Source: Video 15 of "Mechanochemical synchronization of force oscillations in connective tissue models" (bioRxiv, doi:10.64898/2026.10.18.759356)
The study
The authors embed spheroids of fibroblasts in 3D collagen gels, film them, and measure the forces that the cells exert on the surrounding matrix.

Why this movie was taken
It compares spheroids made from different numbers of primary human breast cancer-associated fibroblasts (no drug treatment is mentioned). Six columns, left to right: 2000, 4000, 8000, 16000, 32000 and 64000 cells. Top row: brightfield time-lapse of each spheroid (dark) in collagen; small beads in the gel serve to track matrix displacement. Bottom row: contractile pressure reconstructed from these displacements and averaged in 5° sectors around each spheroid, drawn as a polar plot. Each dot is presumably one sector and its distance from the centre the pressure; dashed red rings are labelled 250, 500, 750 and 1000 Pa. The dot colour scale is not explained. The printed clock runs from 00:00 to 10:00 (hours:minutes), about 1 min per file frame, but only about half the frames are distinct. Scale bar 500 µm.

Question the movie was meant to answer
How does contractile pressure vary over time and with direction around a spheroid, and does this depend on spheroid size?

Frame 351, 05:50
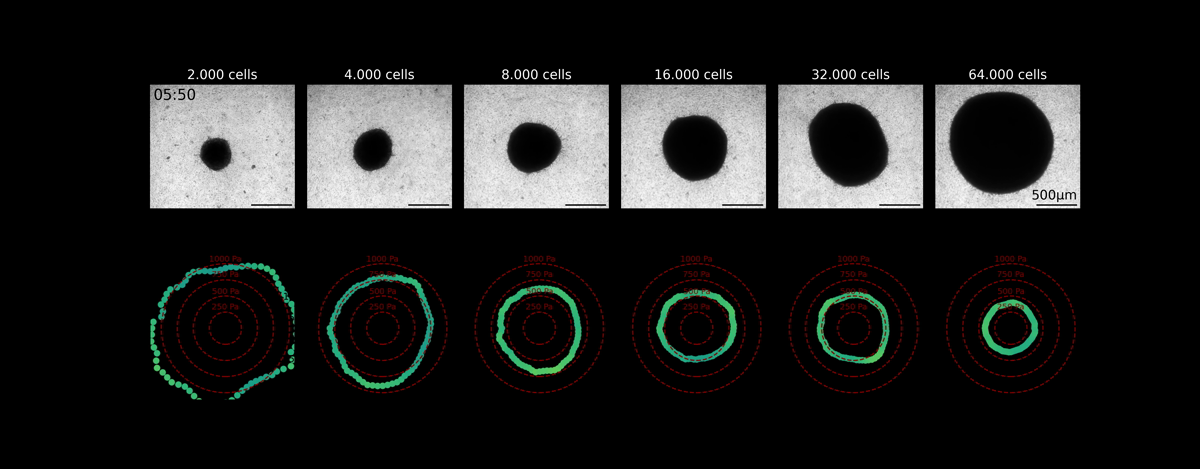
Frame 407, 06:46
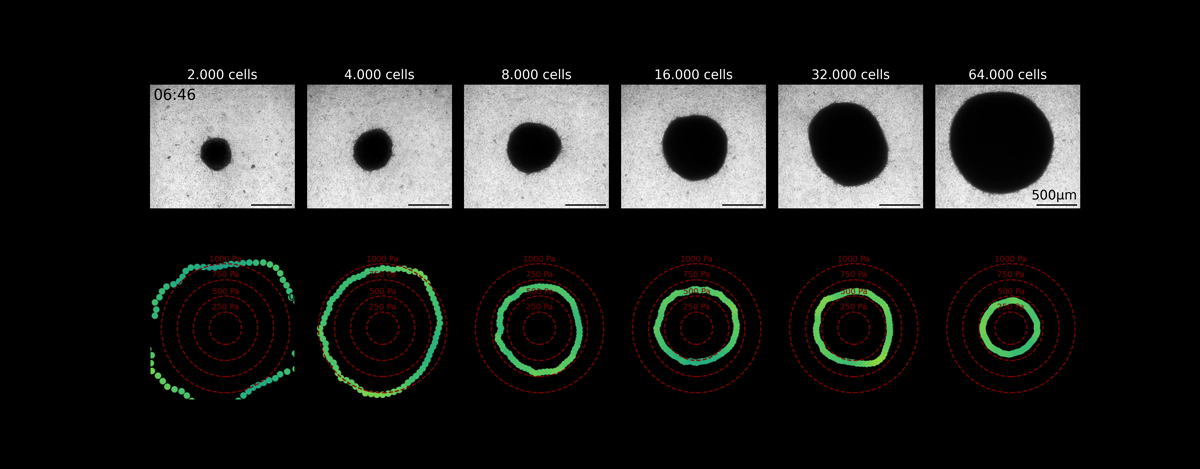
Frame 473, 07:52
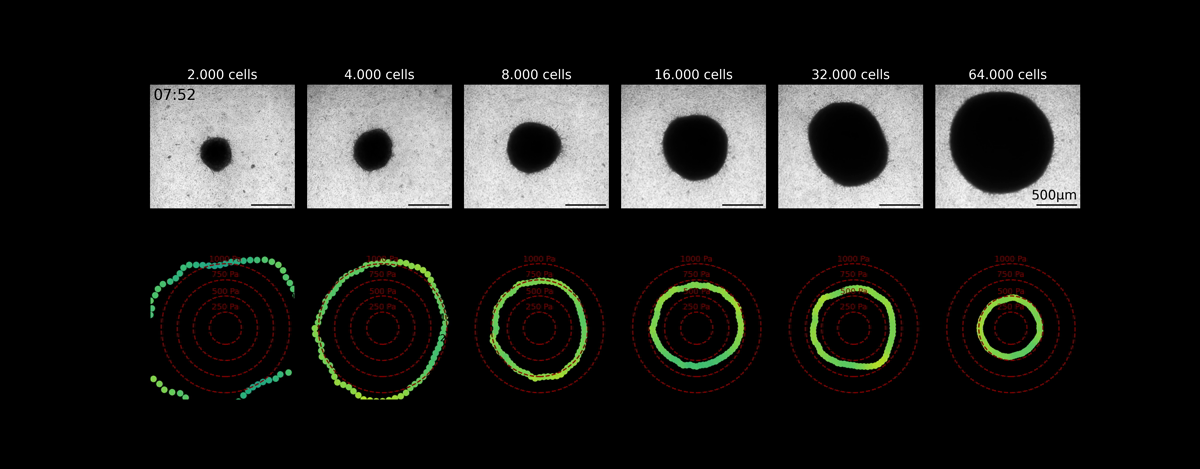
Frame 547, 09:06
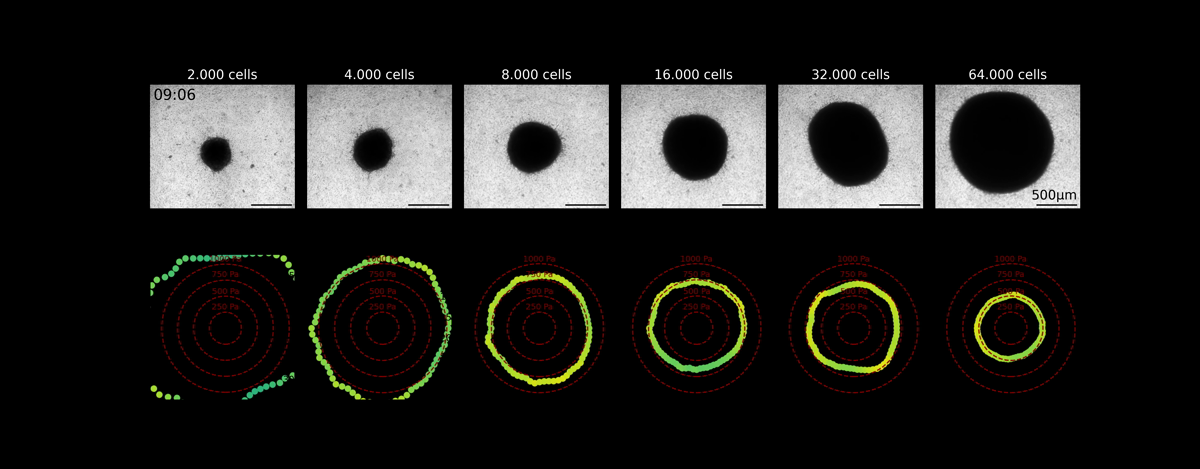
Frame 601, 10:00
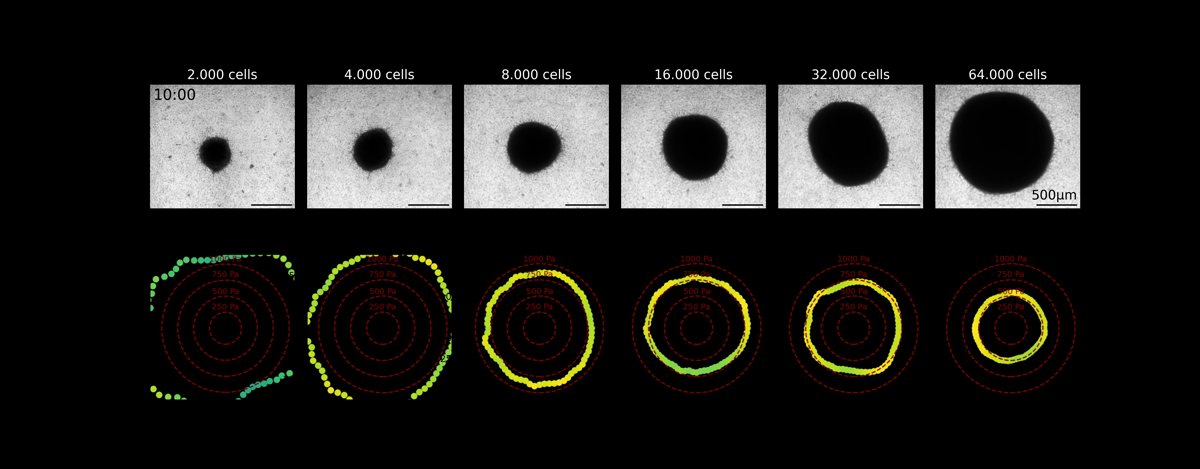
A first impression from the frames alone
The largest spheroids show a faster, fainter beat, near half the period of the small ones. Seen (my notes): mean pressure pulses about every 22-25 minutes up to 16,000 cells but about every 12 minutes at 32,000 and 10-12 at 64,000, with a depth of only 1-2% or less. A bigger coupled system would more intuitively beat slower or not at all. Inference: because the period is near half, several rim domains may each beat at the usual period but out of phase, so that the average shows about twice the frequency and partly cancels. A truly faster local oscillator, for example set by lower stress, is the alternative. Amplitudes are close to reading precision and there is one spheroid per size.

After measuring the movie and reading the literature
Biggest fibroblast balls really do pulse faster
In this movie the two largest of six fibroblast spheroids do pulse about every 11-13 minutes instead of every 20-25, and the whole measured rim speeds up rather than different parts taking turns; the source paper already reports that larger spheroids pulse more often.

Fibroblast spheroids pull on collagen in pulses. The first reader saw the two largest pulse about twice as fast and faintly, and suspected rim domains at the ordinary rhythm but out of step, so that only the average looks fast. Two tests could not be run: cell-free gels and replicate raw data. There is one spheroid per size.

The beat is real in 2 of 2 large spheroids. At 350-590 min the period is 22.1 and 21.1 min at 8,000 and 16,000 cells, 12.5 at 32,000 and 10.9 at 64,000. Pulses are only 1.2% and 0.5% deep, but two halves of the sectors agree (r = 0.994, 0.972), the peaks exceed a shuffled null and wells share no rhythm. SI 17 and optical flow on SI 14 give the same periods, from the same spheroids.

The domain idea fails at the resolved scale. Single sectors should then beat at 22-25 min. At 1 min sampling their medians are 12.5 and 10.9 min, and slow-band power is at most 2% and 5% of fast-band power, while the test finds the slow rhythm at 16,000. The dot plot at 64,000 is noisier (median ratio 0.21), and the gel smooths motion, so very fine patches remain possible. Averaging costs the 64,000 signal about a quarter of its amplitude; most of the faintness is local.

The first reader missed time. Both large spheroids begin near 30 min; at 32,000 the interval drops near 300 min, at 64,000 from about 230 min. Smaller ones shorten too, less. Pressure was rising meanwhile, so low pressure alone does not explain the change. Shallow pulses go with short intervals at 64,000 but not at 32,000. The cause is untested.

The paper reports the main result: higher pulse frequency in larger spheroids, in text, Fig. 7h and ED Fig. 19b, with stripes across all angles in Fig. 7a and ED Fig. 18. Its 20-23 and 15 min are 12 h averages that include the slow start. The nearest other paper opened links stiffness to faster calcium oscillation in single myofibroblasts.

One lead remains, in 1 of 2 large spheroids. After 10 h the 32,000 rim carries motion circling about every 10 min (winding -1 in 243 of 299 time points), which averaging largely cancels. It is absent at 64,000, a weak 20.7 min signal persists in the mean, and rigid image shift is not excluded. The paper already describes traveling waves in pauses.

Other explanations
1. Domains at 22-25 min beating out of phase (first reader): came out against in 2 of 2 large spheroids at the resolved scale; interleaved patches below gel resolution remain. About 7%.
2. Dot reading, PIV noise, stage or shared clock: against in all checks run; no cell-free control. About 2%.
3. A wave circling the rim sets the fast beat: against at 350-590 min, winding 0 in 229/240 (32,000; the other 11 are -1) and 240/240 (64,000). After 10 h see novel case.
4. Lower stress makes the oscillator fast: mixed. Larger spheroids have lower pressure (627 and 455 Pa against 697 at 8,000), but both sped up while their own pressure rose. Low pressure alone does not explain the change in time.
5. Shallower pulse, quicker recovery: mixed. Drop against next interval, Spearman: 64,000 0.77 overall and 0.50 after 300 min; 4,000 0.62 after 300 min; but 32,000 0.12 after 300 min, 16,000 -0.13, 8,000 -0.39 overall.
6. Weaker coupling: untested here; the paper's gap-junction block raises frequency and lowers amplitude. Possible contributor, about 30%.
7. Odd single spheroids: the published 15 spheroids keep the ordering over 12 h, but the step from 21 to 12.5 min is untested in replicates.

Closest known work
Nearest: the source itself, 10.64898/2026.10.18.759356 = PMC13738475 (opened; the PMC entry gave only 2,089 characters). Same: pulses more frequent and smaller in large spheroids. Left as new: only the timing within a spheroid and the sector-level numbers.
PMC3653915 (passages opened): single myofibroblasts have faster calcium oscillations on stiffer substrates (84 to 65 s). Same idea that mechanics tunes period; seconds, single cells, no spheroid size.
PMC12395394 (passages opened): theory of stretch-triggered contraction with pulses and traveling waves; no size-period result in passages read.
PMC7070090 (passages opened): heart-cell rings with a circulating wave beat faster (2.4-3.3 against 0.21 Hz); a different, electrical tissue.
PMC8313529 (abstract listing only, not opened): compression speeds heart spheroids.

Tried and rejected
Sector spectra for hidden 22-25 min domains: none at 1 min sampling. Rotor at 350-590 min: none. One recovery rule for all sizes: inconsistent. Shared stage rhythm: none. The first optical-flow pass removed global translation, which suppresses circling motion; repeated without it, then split by distance, which did not exclude rigid shift. The 6.2 min sector peak at 4,000, 598-800 min (only 2x median), was treated as jitter. Not runnable: cell-free gels, replicate raw data. Six title/abstract searches listed no earlier spheroid size-period paper other than the source.

